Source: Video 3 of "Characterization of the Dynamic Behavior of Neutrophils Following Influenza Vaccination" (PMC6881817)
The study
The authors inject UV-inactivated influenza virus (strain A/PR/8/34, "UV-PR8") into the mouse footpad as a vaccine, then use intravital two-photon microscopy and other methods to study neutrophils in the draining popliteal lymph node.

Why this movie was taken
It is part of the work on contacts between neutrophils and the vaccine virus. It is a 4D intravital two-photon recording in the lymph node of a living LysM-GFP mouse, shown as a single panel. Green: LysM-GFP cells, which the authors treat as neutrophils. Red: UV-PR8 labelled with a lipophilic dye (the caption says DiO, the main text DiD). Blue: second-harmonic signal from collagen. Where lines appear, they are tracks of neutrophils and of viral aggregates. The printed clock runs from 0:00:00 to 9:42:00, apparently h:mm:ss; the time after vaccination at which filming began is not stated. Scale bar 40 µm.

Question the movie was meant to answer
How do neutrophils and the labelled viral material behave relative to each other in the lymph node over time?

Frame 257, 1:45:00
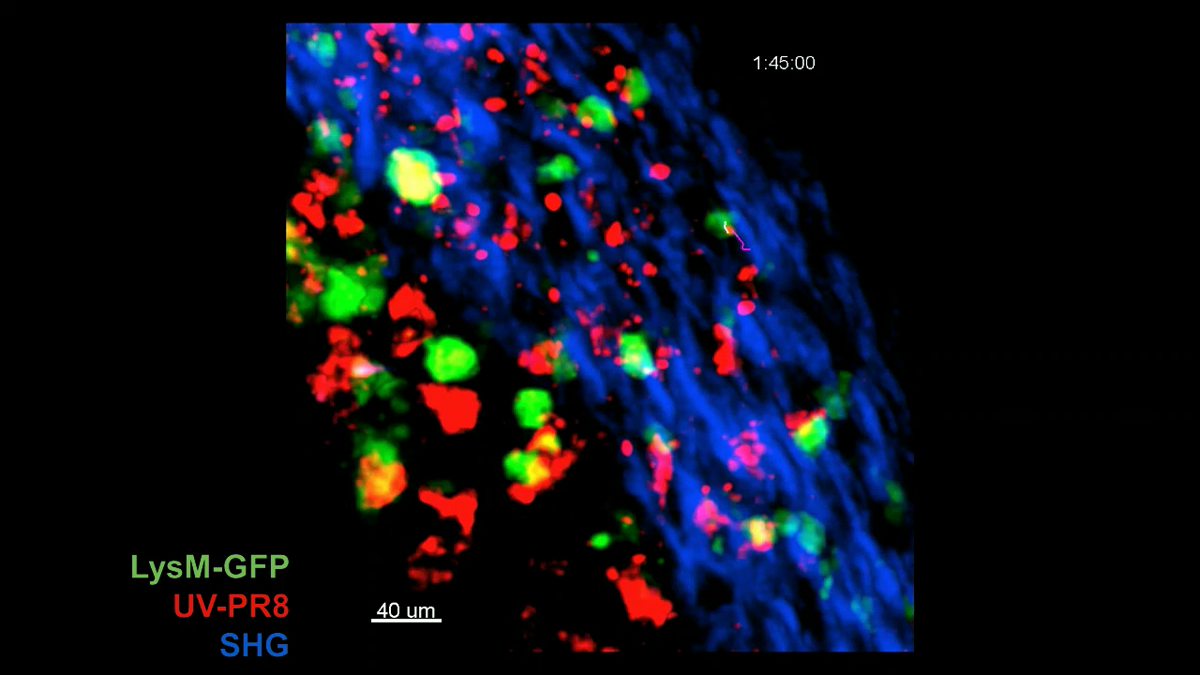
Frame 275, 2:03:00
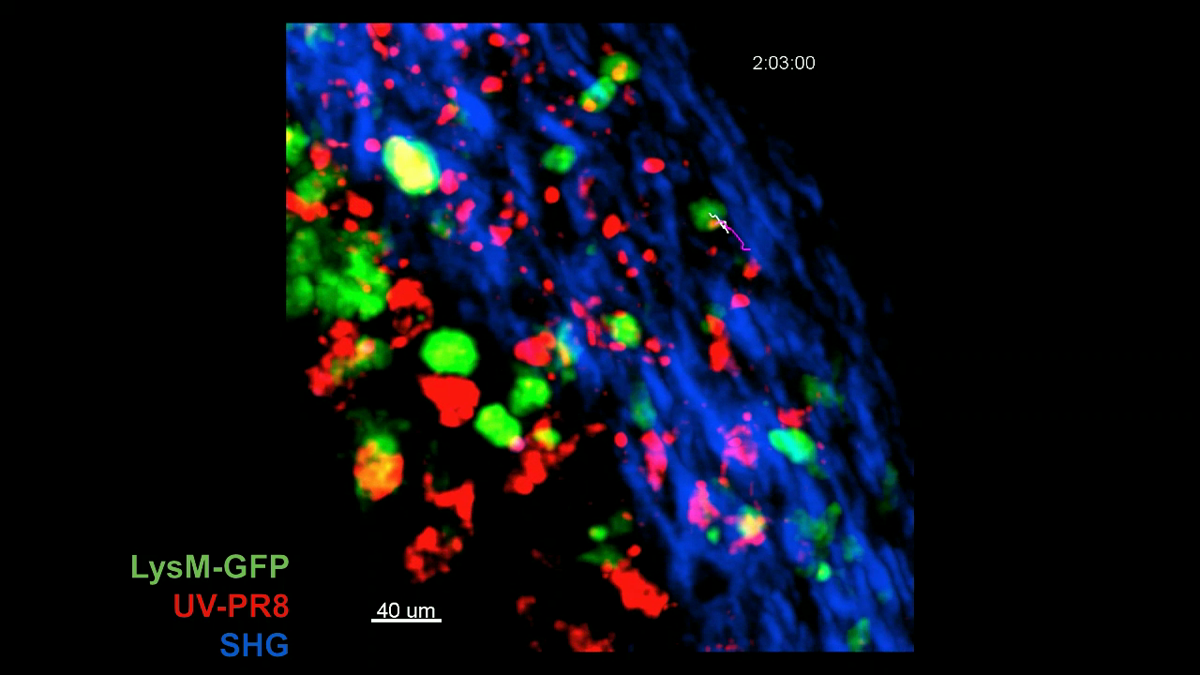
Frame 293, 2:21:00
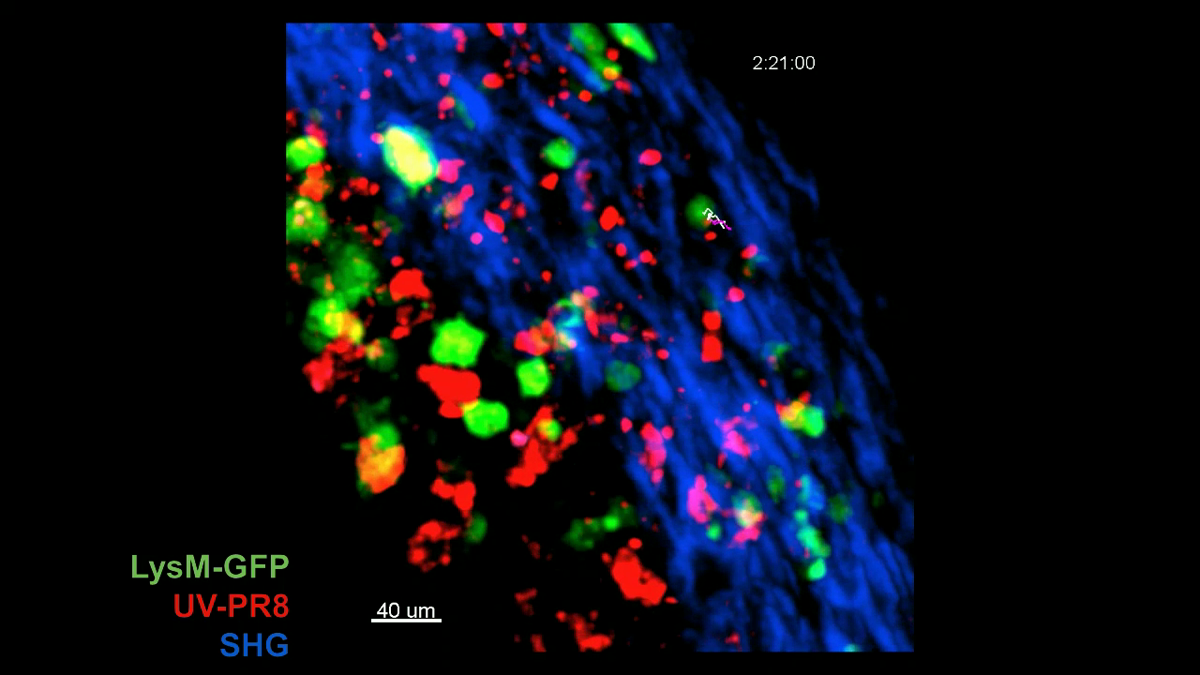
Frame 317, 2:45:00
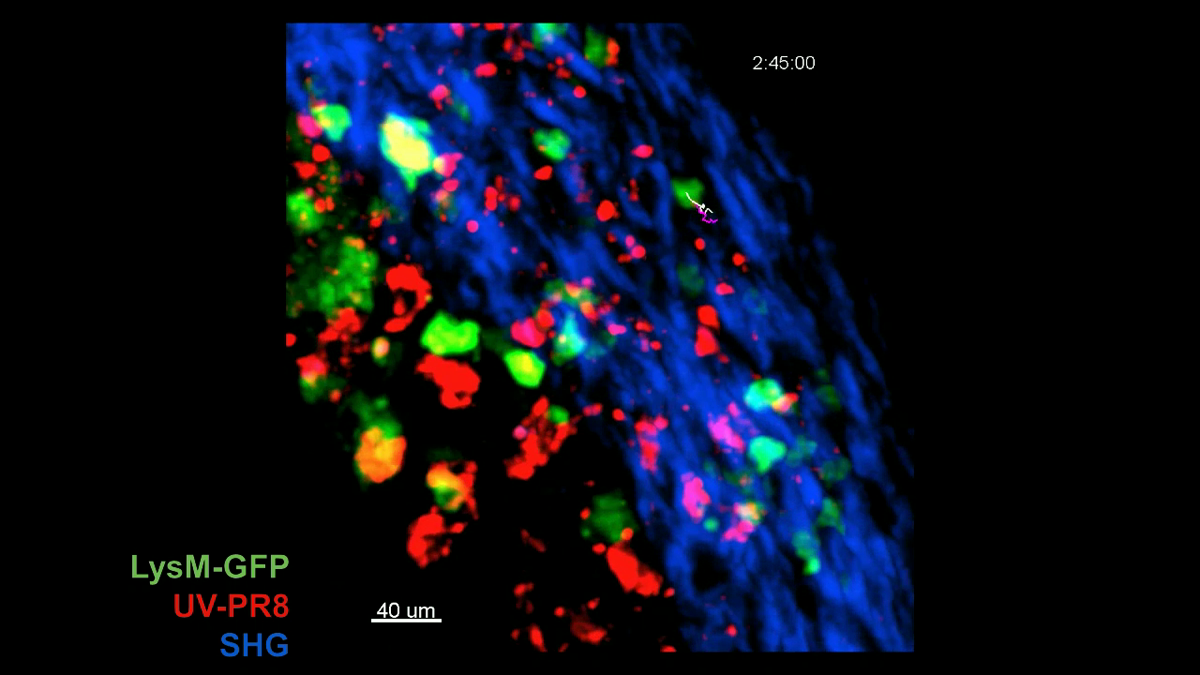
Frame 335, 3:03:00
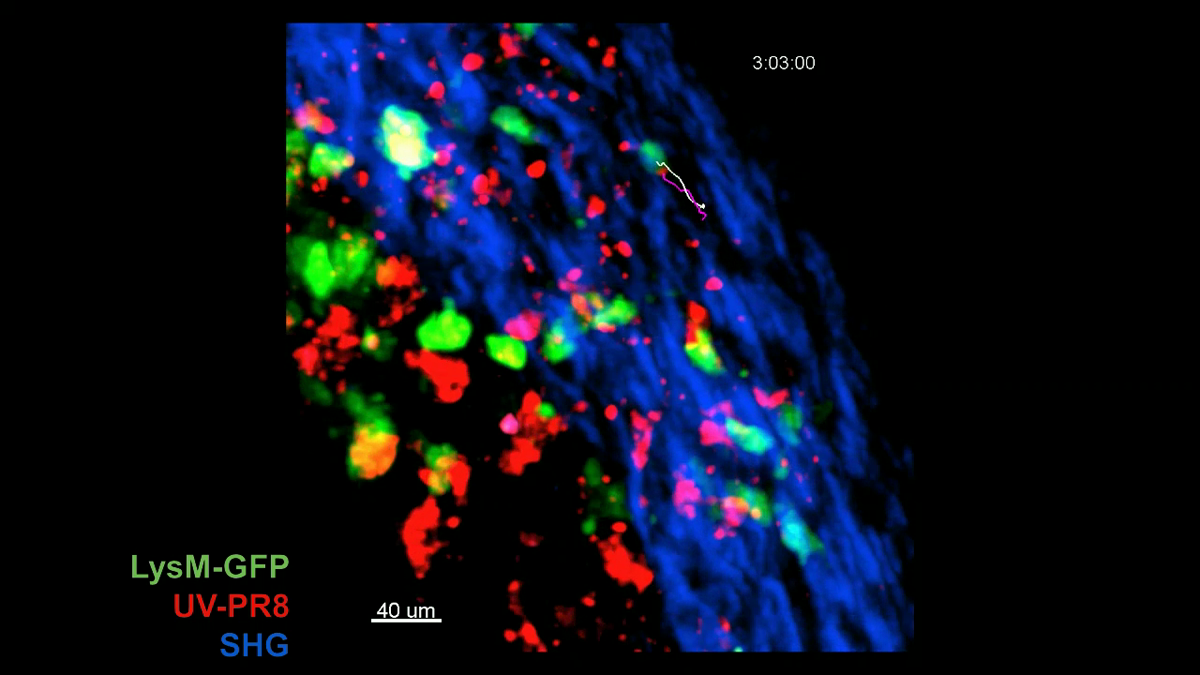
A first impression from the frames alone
The virus-associated tracked cell closes on a resident virus-loaded body for five hours and ends there. Frames: rough contact-sheet measurements relative to the bright body give a separation of about 180 µm at 1:45, 130 µm at 3:24, 85 µm at 4:42 and 45 µm at 6:24, with contact or near contact at 6:39. The cell lingers beside it, then crawls onto it around 8:18-8:33, where cell and virus can no longer be separated. The notes describe segments but not this net approach. Inference: the cell could be homing to a phagocyte and possibly handing over virus. A channel, collagen guidance, lymph flow or chance could give the same path, and this is a single selected cell.

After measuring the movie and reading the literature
Virus-carrying neutrophil visits loaded cell, then leaves
In one movie, one tracked green cell carrying a speck of labelled vaccine virus moves about 160 µm to a stationary virus-filled cell, lies against it in projection for about an hour, and then moves off with a red speck at its rear, so neither homing to that cell nor a hand-over of virus is shown.

One green (LysM-GFP) cell carrying a red speck of labelled, inactivated virus was followed by the authors for about seven hours. The first reader noticed that it approaches a large, stationary green-and-red body and suggested homing and hand-over of virus. The tests that would settle this, depth from raw stacks and two virus colours, cannot be run on this file, and the other three movies opened cannot repeat it. Everything below is one cell, one body, one movie.

The approach is real. Relative to the body, the distance falls from 181 µm at 1:45 to 22 µm at 6:36. Tissue drift is large but mostly shared and cannot account for it.

The ending is not as described. At 6:39 the cell slips past and stays 36-48 µm away for about an hour. It touches again at about 8:12-8:24 and lies as a green cap on the body's top for about an hour. From 9:27 it pulls away; by 9:33-9:42 a dark gap separates the two and a red particle sits at the rear of the leaving cell. The particle emerges where the authors' virus track stopped. That it is the same particle is inference: for about 40 minutes it merged with the body's red, and afterwards it measures 17-35 µm², smaller than most earlier, overlay-inflated values. The body's red area does not end higher. Complete hand-over is therefore unlikely; partial exchange either way remains open.

Is the body an attractor? Evidence for: a mean cosine of 0.74, all five segments of this one path approaching, a return after passing, and a shuffled-turn null that reaches the body in only 0.04% of runs. Evidence against: 23 of 41 other capsule tracks approach, near half; 17 track fragments come near the body against 11-24 at eight control points, a weak negative because fragments are not cells and glare hides neighbours; and rotating the real path hits the target in 5-9% of headings, before allowing for selection of cell and target. Cause is untested; fibre guidance was judged only by eye.

The paper already reports virus transport over 7 h from this movie, and Fig. 3C-D show the track and a distance plot that stops near 520 min. The passages read do not mention the body. Carriage of bacteria by lymph-node neutrophils and neutrophil-to-macrophage transfer are known elsewhere. LysM-GFP also marks monocytes, so cell types are not proved. What is left as new is an anecdote: one cargo-bearing cell visits a loaded cell and leaves with red cargo.

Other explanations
1. Homing to the body, about 15%. For: cosine 0.74, 5 of 5 segments approach, shuffled null 0.04%, a return after passing. Against: no enrichment of other cells, overshoot, departure, 1 selected cell.
2. Handing over virus, whole or in part, about 8%. For: an hour of apposition, particle unresolved for about 40 min, smaller particle afterwards. Against: a particle leaves with the cell; the body's red area ends lower, not higher. Whole transfer is unlikely, partial transfer not excluded.
3. Pick-up of a new particle from the body, the original left behind, about 7%. For: particle lost against the apex, size differs, body red area falls 1469 to 1211 px. Against: continuous virus track by the authors; loss of overlap would also lower the area.
4. Guidance by channel or collagen: may add to the best explanation. The early leg runs along the fibres, the later one across them, by eye only. Not measured.
5. Overlap at another depth without contact, about 20%, can coexist with the best explanation; dimming at 6:30-6:39 suggests a depth change at the first pass.
6. Tissue drift or a display artefact as the cause of the approach: rejected in the body's frame.

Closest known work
Nearest: PMC6881817 (source, opened): same cell and track, 7 h of virus transport. Left as new: only the position of this track relative to one loaded cell, the stay, and the departure.
PMC6746390 (opened, passages): neutrophil-to-macrophage 'shuttling' of fungal spores in zebrafish and zymosan with mouse cells in vitro, through tethered contact. Same idea as the hand-over; no transfer is seen here.
PMC4401519 (opened, passages): neutrophils carry S. aureus while migrating in mouse lymph node. Same kind of transport; no visit to a loaded phagocyte in the passages read.
PMC6262026 (opened, passages): monocytes take up debris of dying sinus macrophages, and LysM-EGFP also marks monocytes, so neither green cell here is proved to be a neutrophil.
PMC8231499, PMC3365896 (openings only, not opened): neutrophil location in node sinuses; lymphocytes acquiring macrophage blebs.

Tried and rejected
Phase correlation of SHG under-read drift (-24 px) and was replaced by template matching and by the body as reference. The first body tracker failed and was replaced. Particle size cannot prove identity, and points if anything to a smaller particle afterwards. Body red area is only a coarse negative for transfer, being saturated and overlapped. The shuffled-turn null favours homing but rarely travels as far as the real cell, so the rotation null was preferred; both are reported. Identity during the stay was checked in the separate red and green channels, not from the overlay alone.

